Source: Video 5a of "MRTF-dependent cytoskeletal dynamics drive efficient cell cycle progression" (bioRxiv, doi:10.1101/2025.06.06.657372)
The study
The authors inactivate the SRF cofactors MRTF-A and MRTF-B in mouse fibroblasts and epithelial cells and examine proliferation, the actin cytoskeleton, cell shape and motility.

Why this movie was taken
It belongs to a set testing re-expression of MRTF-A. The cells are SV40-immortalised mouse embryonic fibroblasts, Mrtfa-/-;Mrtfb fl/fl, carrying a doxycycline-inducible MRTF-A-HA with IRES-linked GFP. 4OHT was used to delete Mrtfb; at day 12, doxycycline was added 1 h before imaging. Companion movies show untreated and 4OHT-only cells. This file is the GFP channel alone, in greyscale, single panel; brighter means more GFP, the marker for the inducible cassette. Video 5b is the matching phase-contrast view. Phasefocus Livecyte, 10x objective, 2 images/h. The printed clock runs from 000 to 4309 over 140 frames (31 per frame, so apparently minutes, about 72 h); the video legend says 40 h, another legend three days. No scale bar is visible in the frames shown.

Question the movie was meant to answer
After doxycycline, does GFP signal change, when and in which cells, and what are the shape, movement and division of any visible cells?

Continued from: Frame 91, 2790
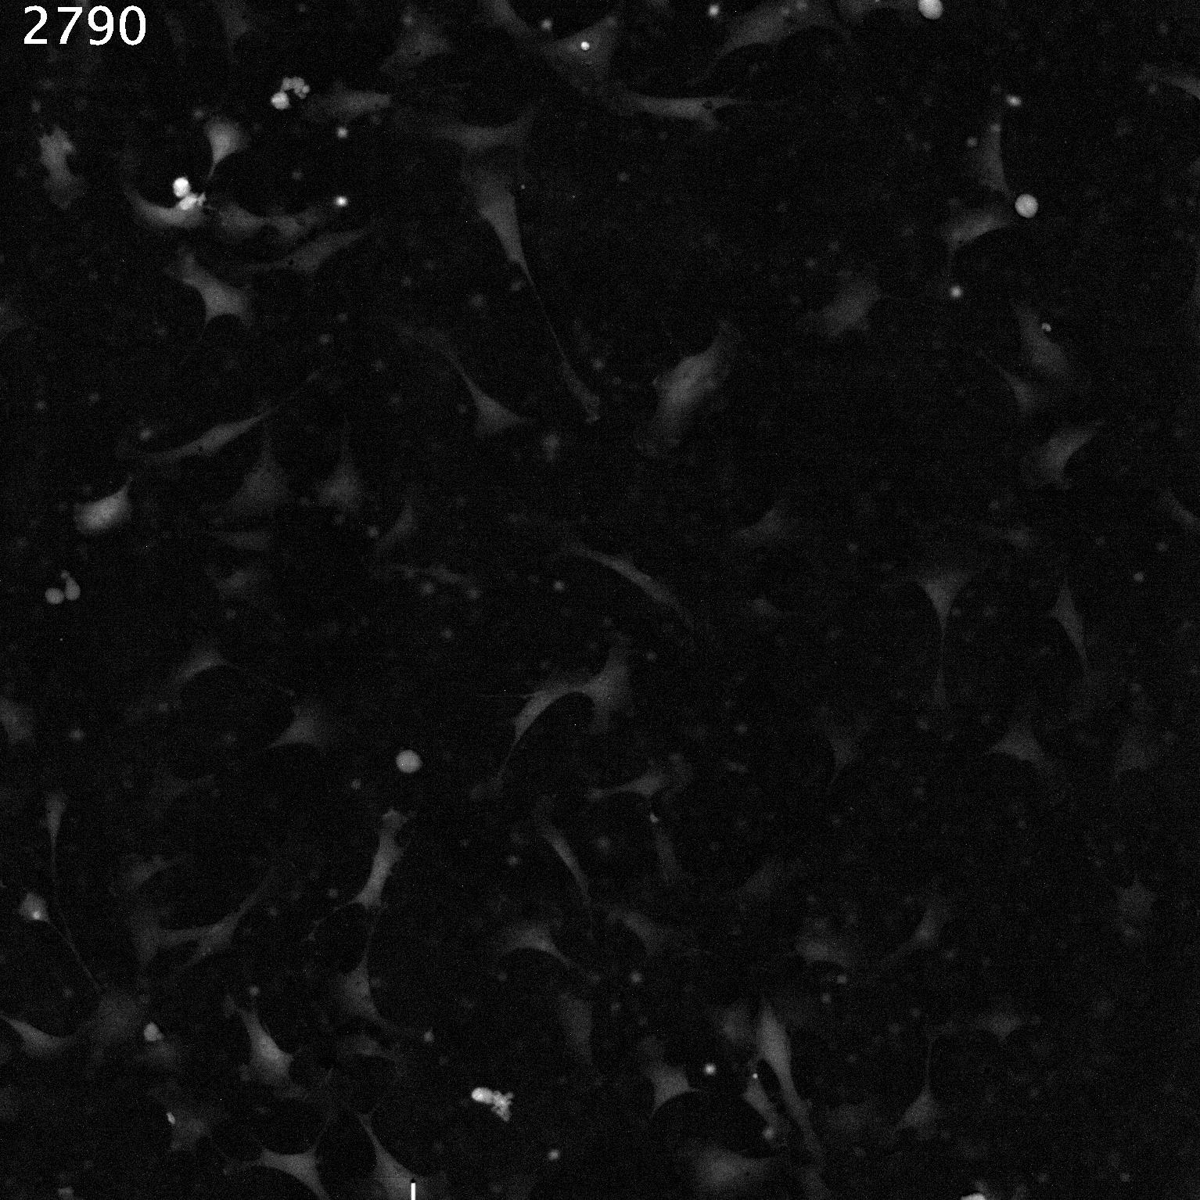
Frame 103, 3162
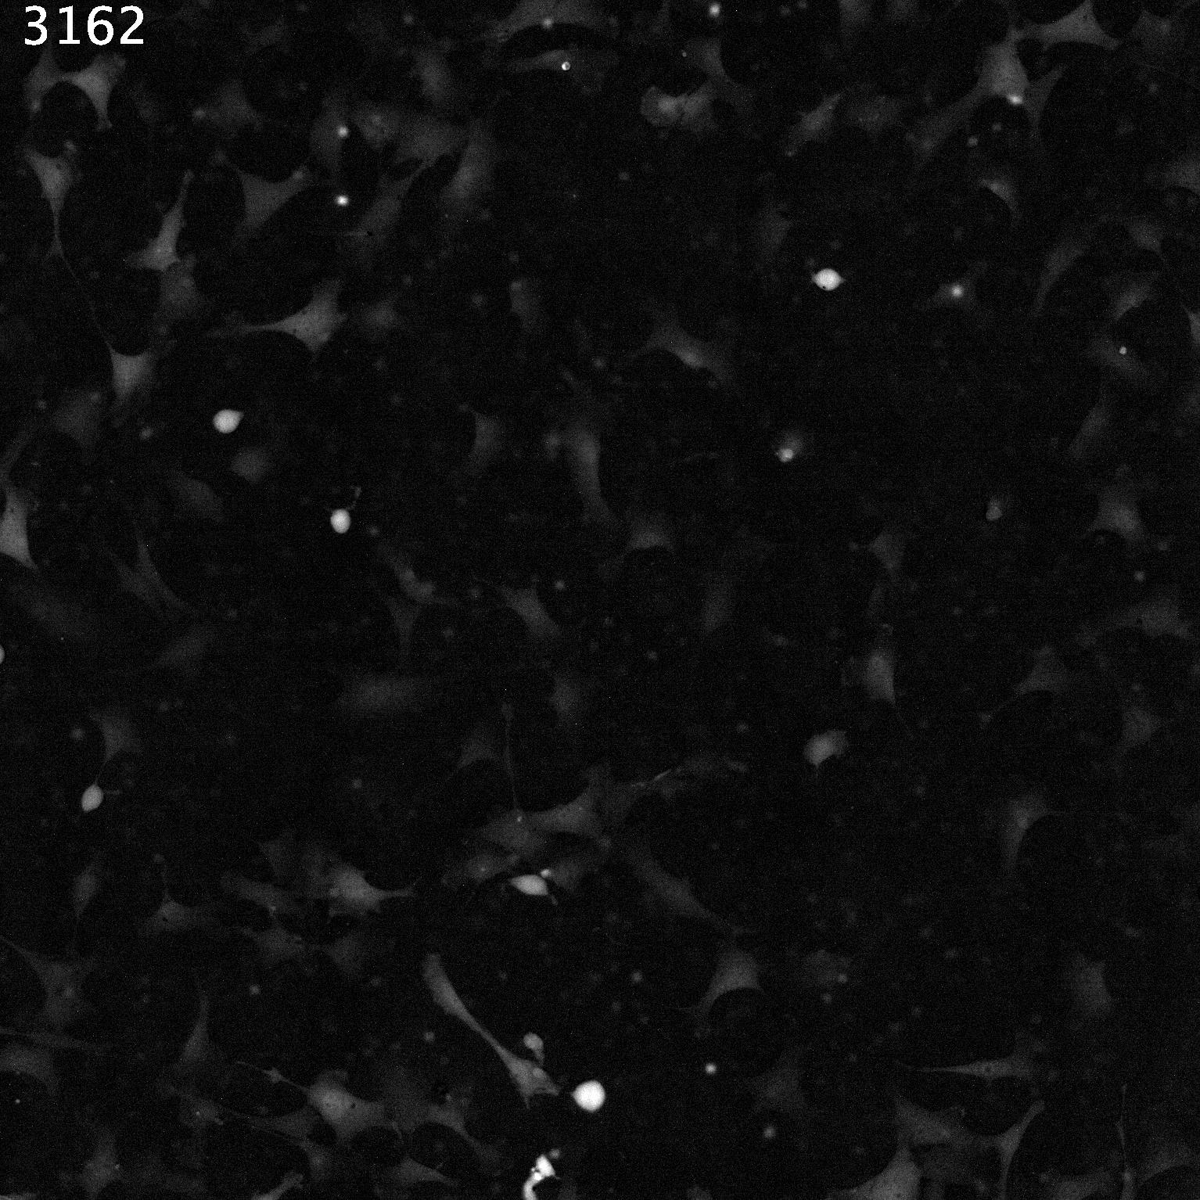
The GFP-positive fibroblasts keep dividing. One broad, dim cell on the left side rounds up by clock 2914, is two small curved daughters by 2976, and these have flattened by 3038; a very bright round cell near the centre follows the same course. If the clock is in minutes, division and early re-spreading take about two hours, so these cells can evidently contract, split and re-attach.

The ragged clusters prove transient: the upper-left one at 2790 gives way to spread cells by 2852, and two at 3038 are replaced by small spread cells by 3100. This supports blebbing daughters in late mitosis, though occasional death remains possible. Several compact cells remain at 3162. One of them, left of centre, has stayed round since 3069 and keeps a thread, probably a retraction fibre, so not every cell passes through mitosis at the same pace.

An upper-left cell travels about one body length, its tail trailing. Spread cells are still no brighter.

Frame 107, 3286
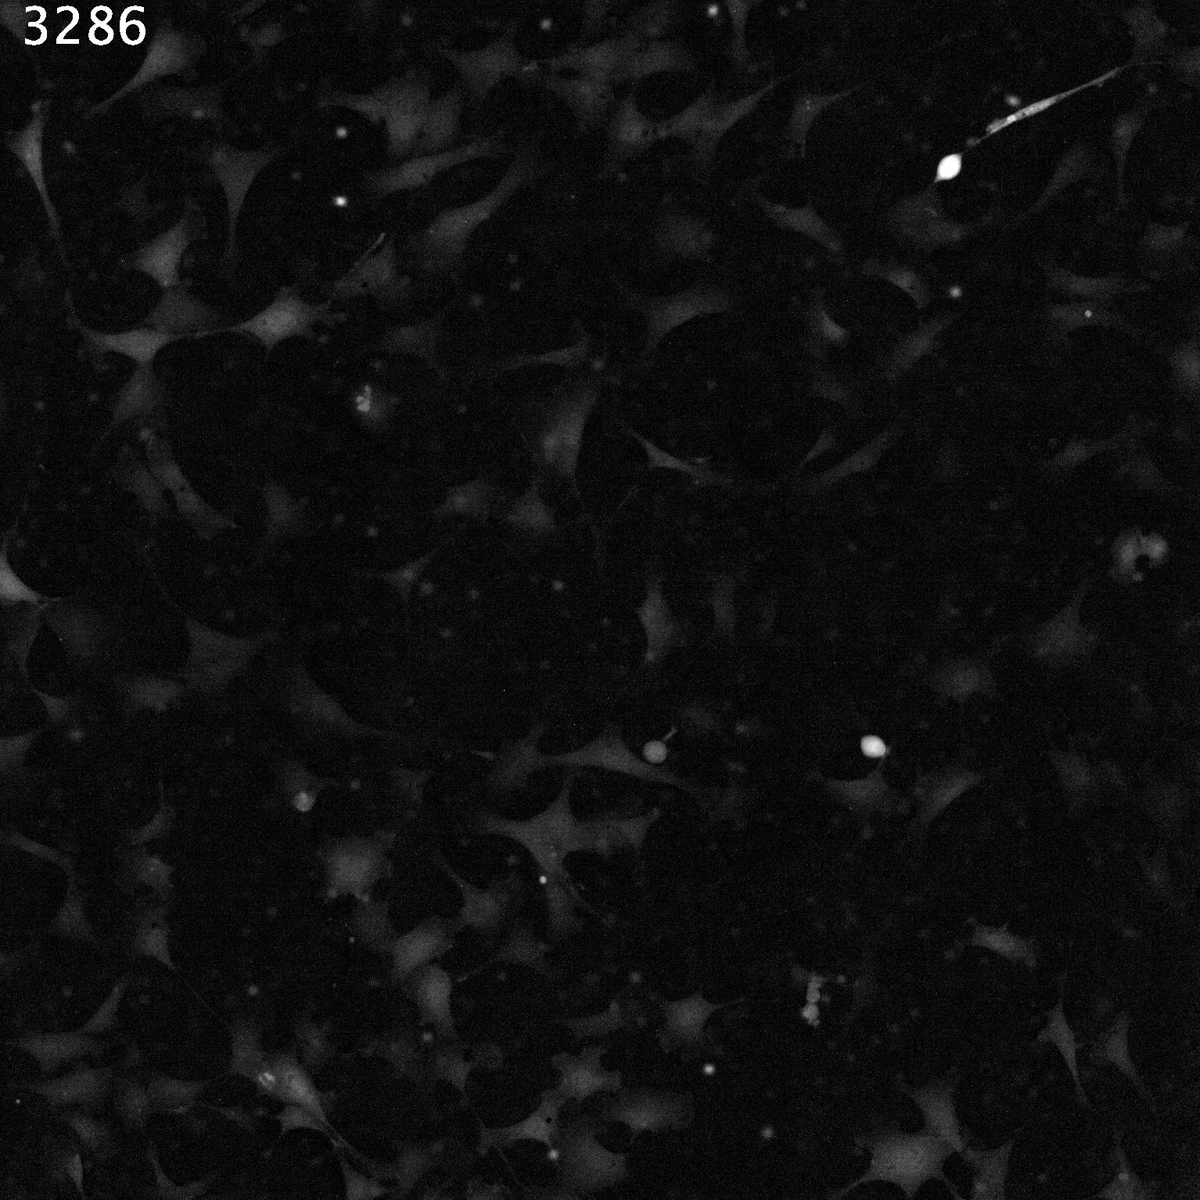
The labelled fibroblasts pass through repeated rounds of division, and the sequence is now clear in several cells. One on the right side is round at clock 3224, a ragged chain at 3255 and two thick, flattening lobes around a dark gap by 3286. The round cells at upper left, upper centre and bottom centre at 3162 follow the same course: irregular, beaded or two-lobed by 3193, then spread cells by 3255 to 3286. This strengthens the reading of blebbing at mitotic exit, probably cortical contractility reshaping daughters before they re-adhere. The compact cell with a thread, round since 3069, turns ragged only at 3255 to 3286, so it leaves the rounded state more slowly than its neighbours.

In the lower middle, an elongated cell broadens at its upper end by 3193 and has lost its long tail by 3224, as if a new front formed and the rear then detached quickly. At upper right, two overlapping elongated cells part: one stretches into a thin, bright strand by 3286 while the other draws in to a very bright round body beside it, probably entering mitosis. Spread cells remain dim, so GFP supply still roughly matches dilution.

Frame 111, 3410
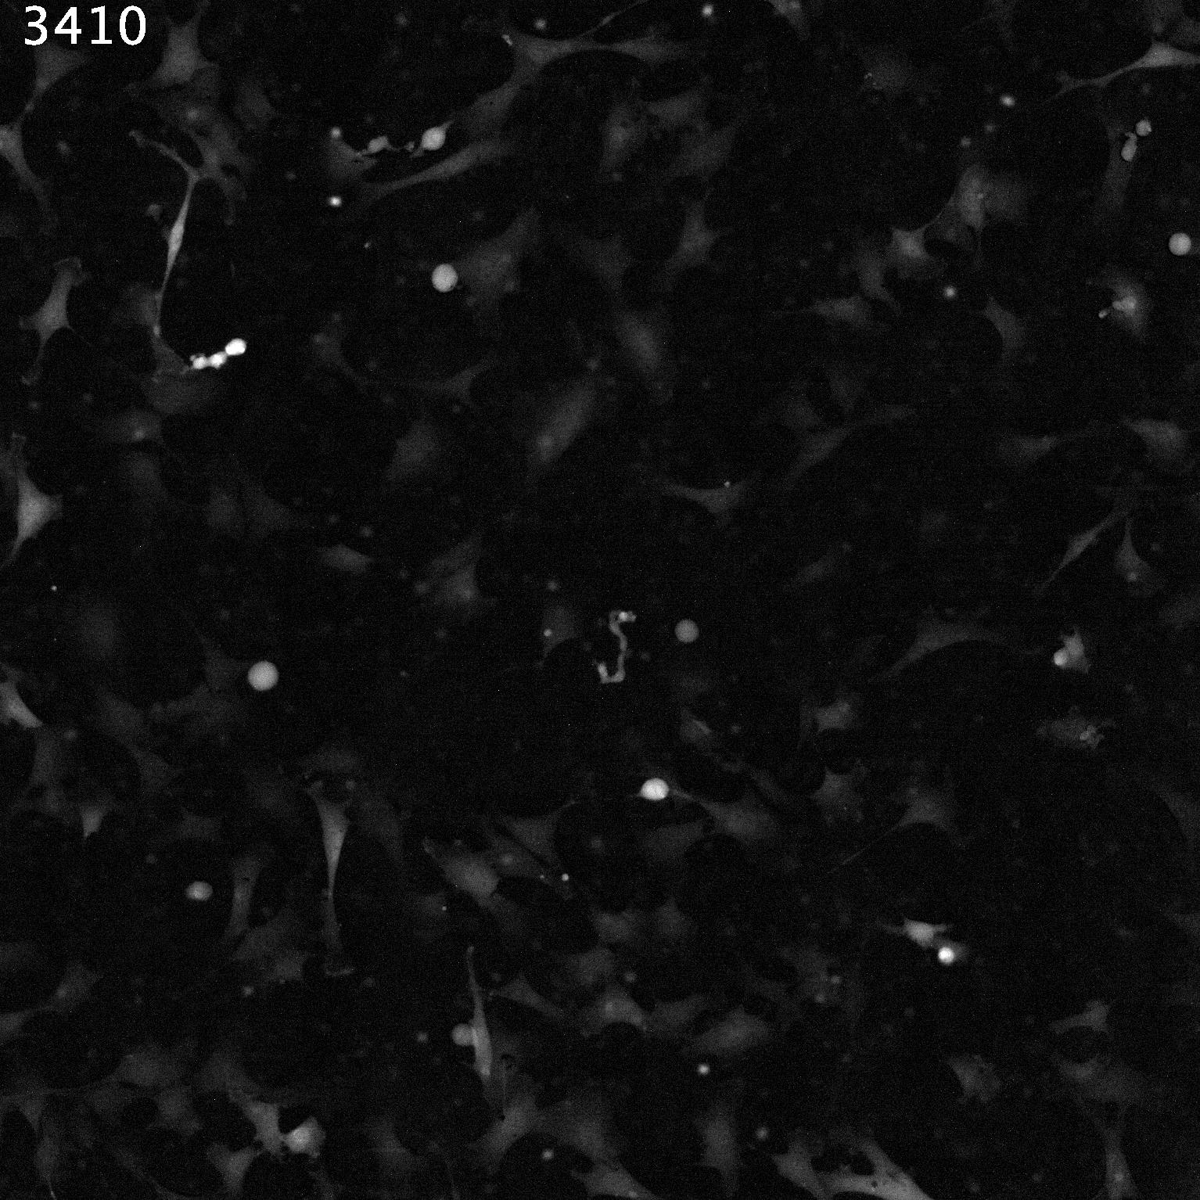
The GFP-positive fibroblasts divide at a brisk pace, with about a dozen compact or ragged cells at clock 3410 against roughly half that at 3286. In the upper left, one cell rounds on a thread by 3317, is two blebbing clusters by 3348 and is flattening by 3379. Its neighbour stretches out by 3348, then rounds up brightly by 3379, keeping a fine thread at each end. These are probably retraction fibres, which in other adherent cells hold mitotic cells to their old adhesions; the way the edge retracts there correlates with the spindle axis (PMC4910015). By 3410 that cell is a chain of lobes along roughly its former long axis, fitting such guidance.

The pace varies: a very bright cell at lower left goes from round to flattening in about 60 clock units, whereas a round cell on the left stays unsplit from 3348 to 3410, possibly slower in mitosis.

At upper right the round body beside the bright strand is lobed by 3317 and spreading by 3348, while the strand persists as a separate, moving, elongated cell.

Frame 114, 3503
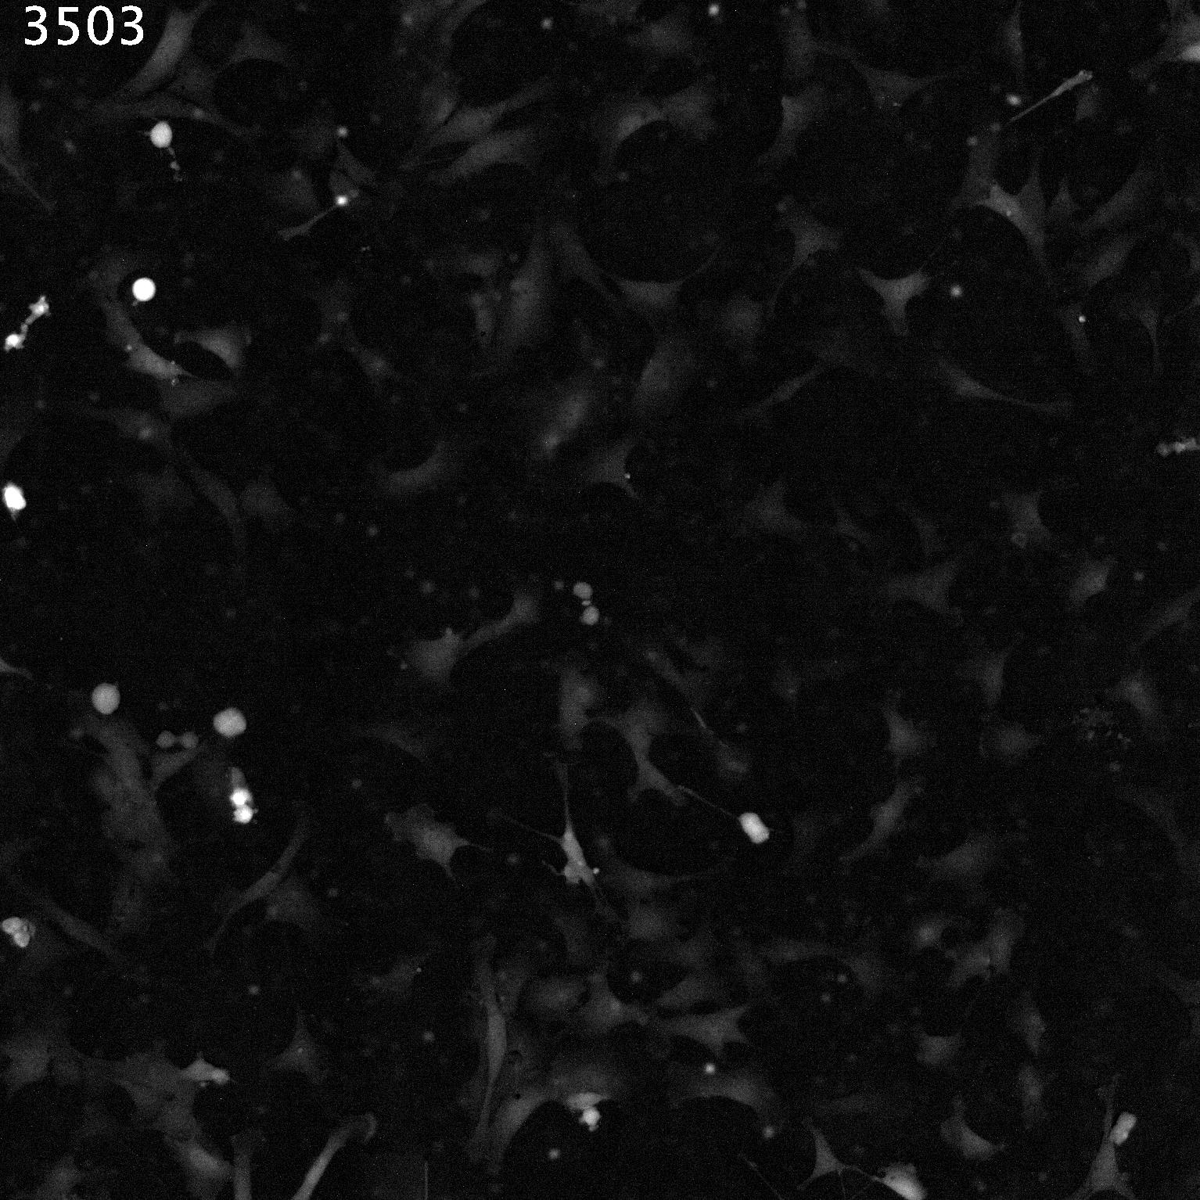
The GFP-positive fibroblasts keep dividing briskly, with a dozen or more compact, lobed or ragged cells still present at clock 3503. The shift from adherent to mitotic shape can be abrupt. A long, tapered cell at lower left is still stretched at 3441, has rounded on a fine thread by 3472 and is two-lobed by 3503. Rounding so quickly probably needs prompt release of adhesions and a contractile, stiffening cortex. The lobed chain at upper left has flattened into two cells around a gap by 3472, confirming that division.

One cell on the left remains the exception: single and round since 3348, it briefly looks notched at 3441 but has not split by 3503, while neighbours divide and re-spread. A mitotic delay is now likelier, perhaps from faulty chromosome attachment; SV40 large T disturbs mitosis in other cells. A dying or detached cell is also possible.

On the right side, a granular cell is reduced to scattered specks, probably a death. Spread cells remain dim.

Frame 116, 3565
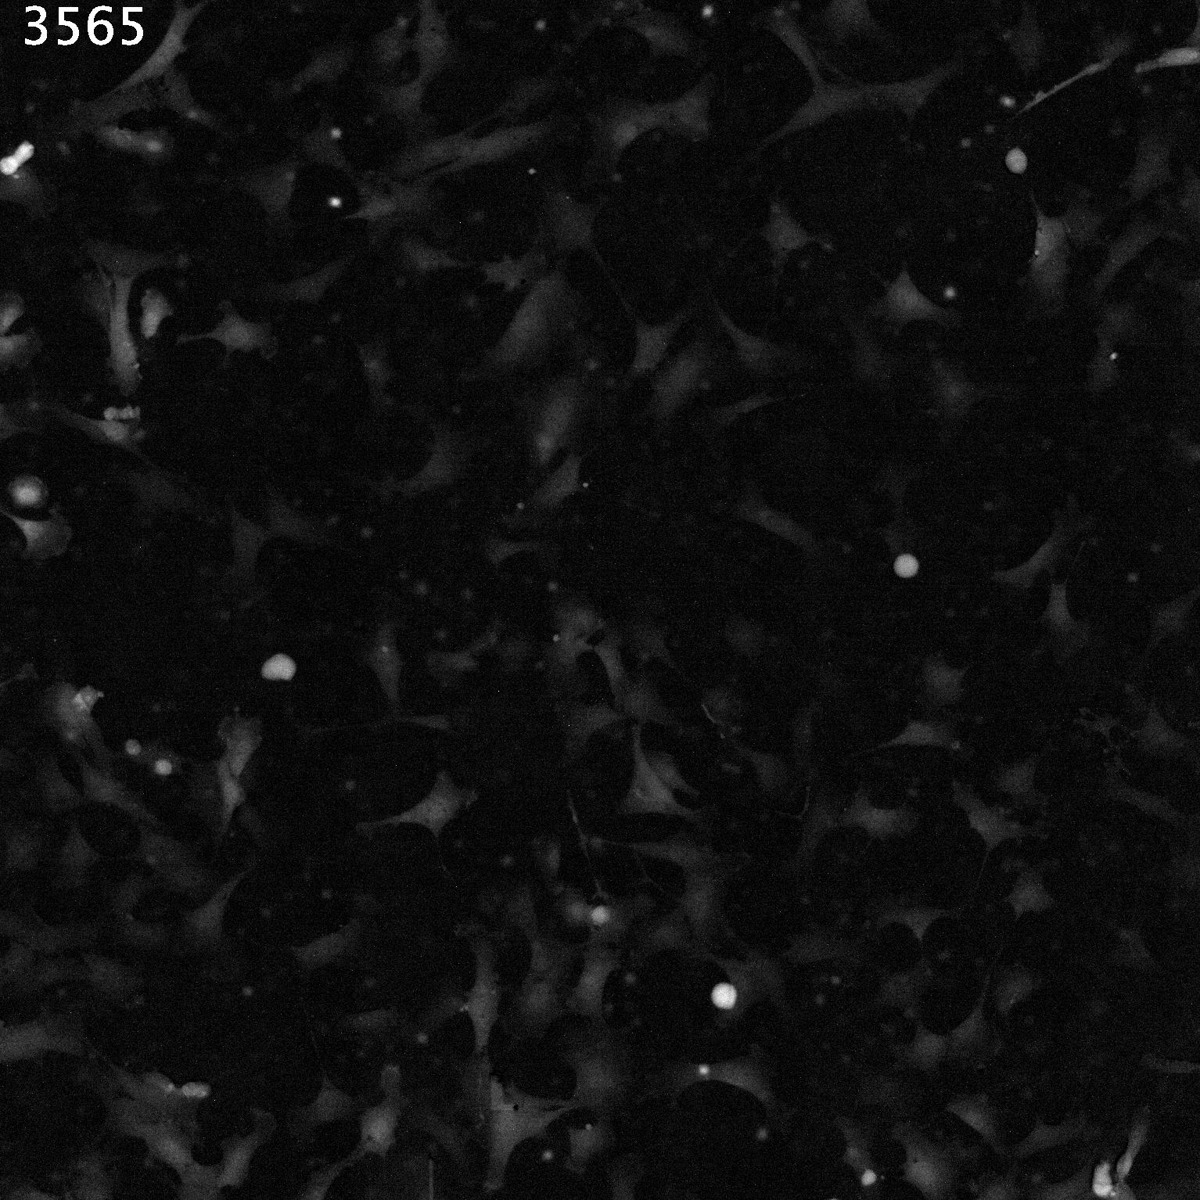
The GFP-positive fibroblasts keep entering and leaving mitosis. In the upper left, a cell not evident as rounded at clock 3503 is a sphere by 3534 and a beaded row by 3565; if the clock is in minutes, it rounds up and starts blebbing within about an hour. Nearby, the round cell with a thread becomes beaded, then flattens, and the ragged chain at the left edge opens into two flattening bodies. Near the centre, a compact cell elongates into lobes along its thread by 3534 and gives way to spread cells, again compatible with guidance by retraction fibres. A branched neighbour draws in, leaving threads behind, and three cells elsewhere are newly round.

Re-adhesion can be uneven: at the left edge one body spreads while its probable sister stays round and out of focus, perhaps still raised.

One left-side round cell remains unsplit and has drifted about two diameters, so weak anchorage is likely, with mitotic delay or detachment both possible. The specks on the right persist, supporting death there.

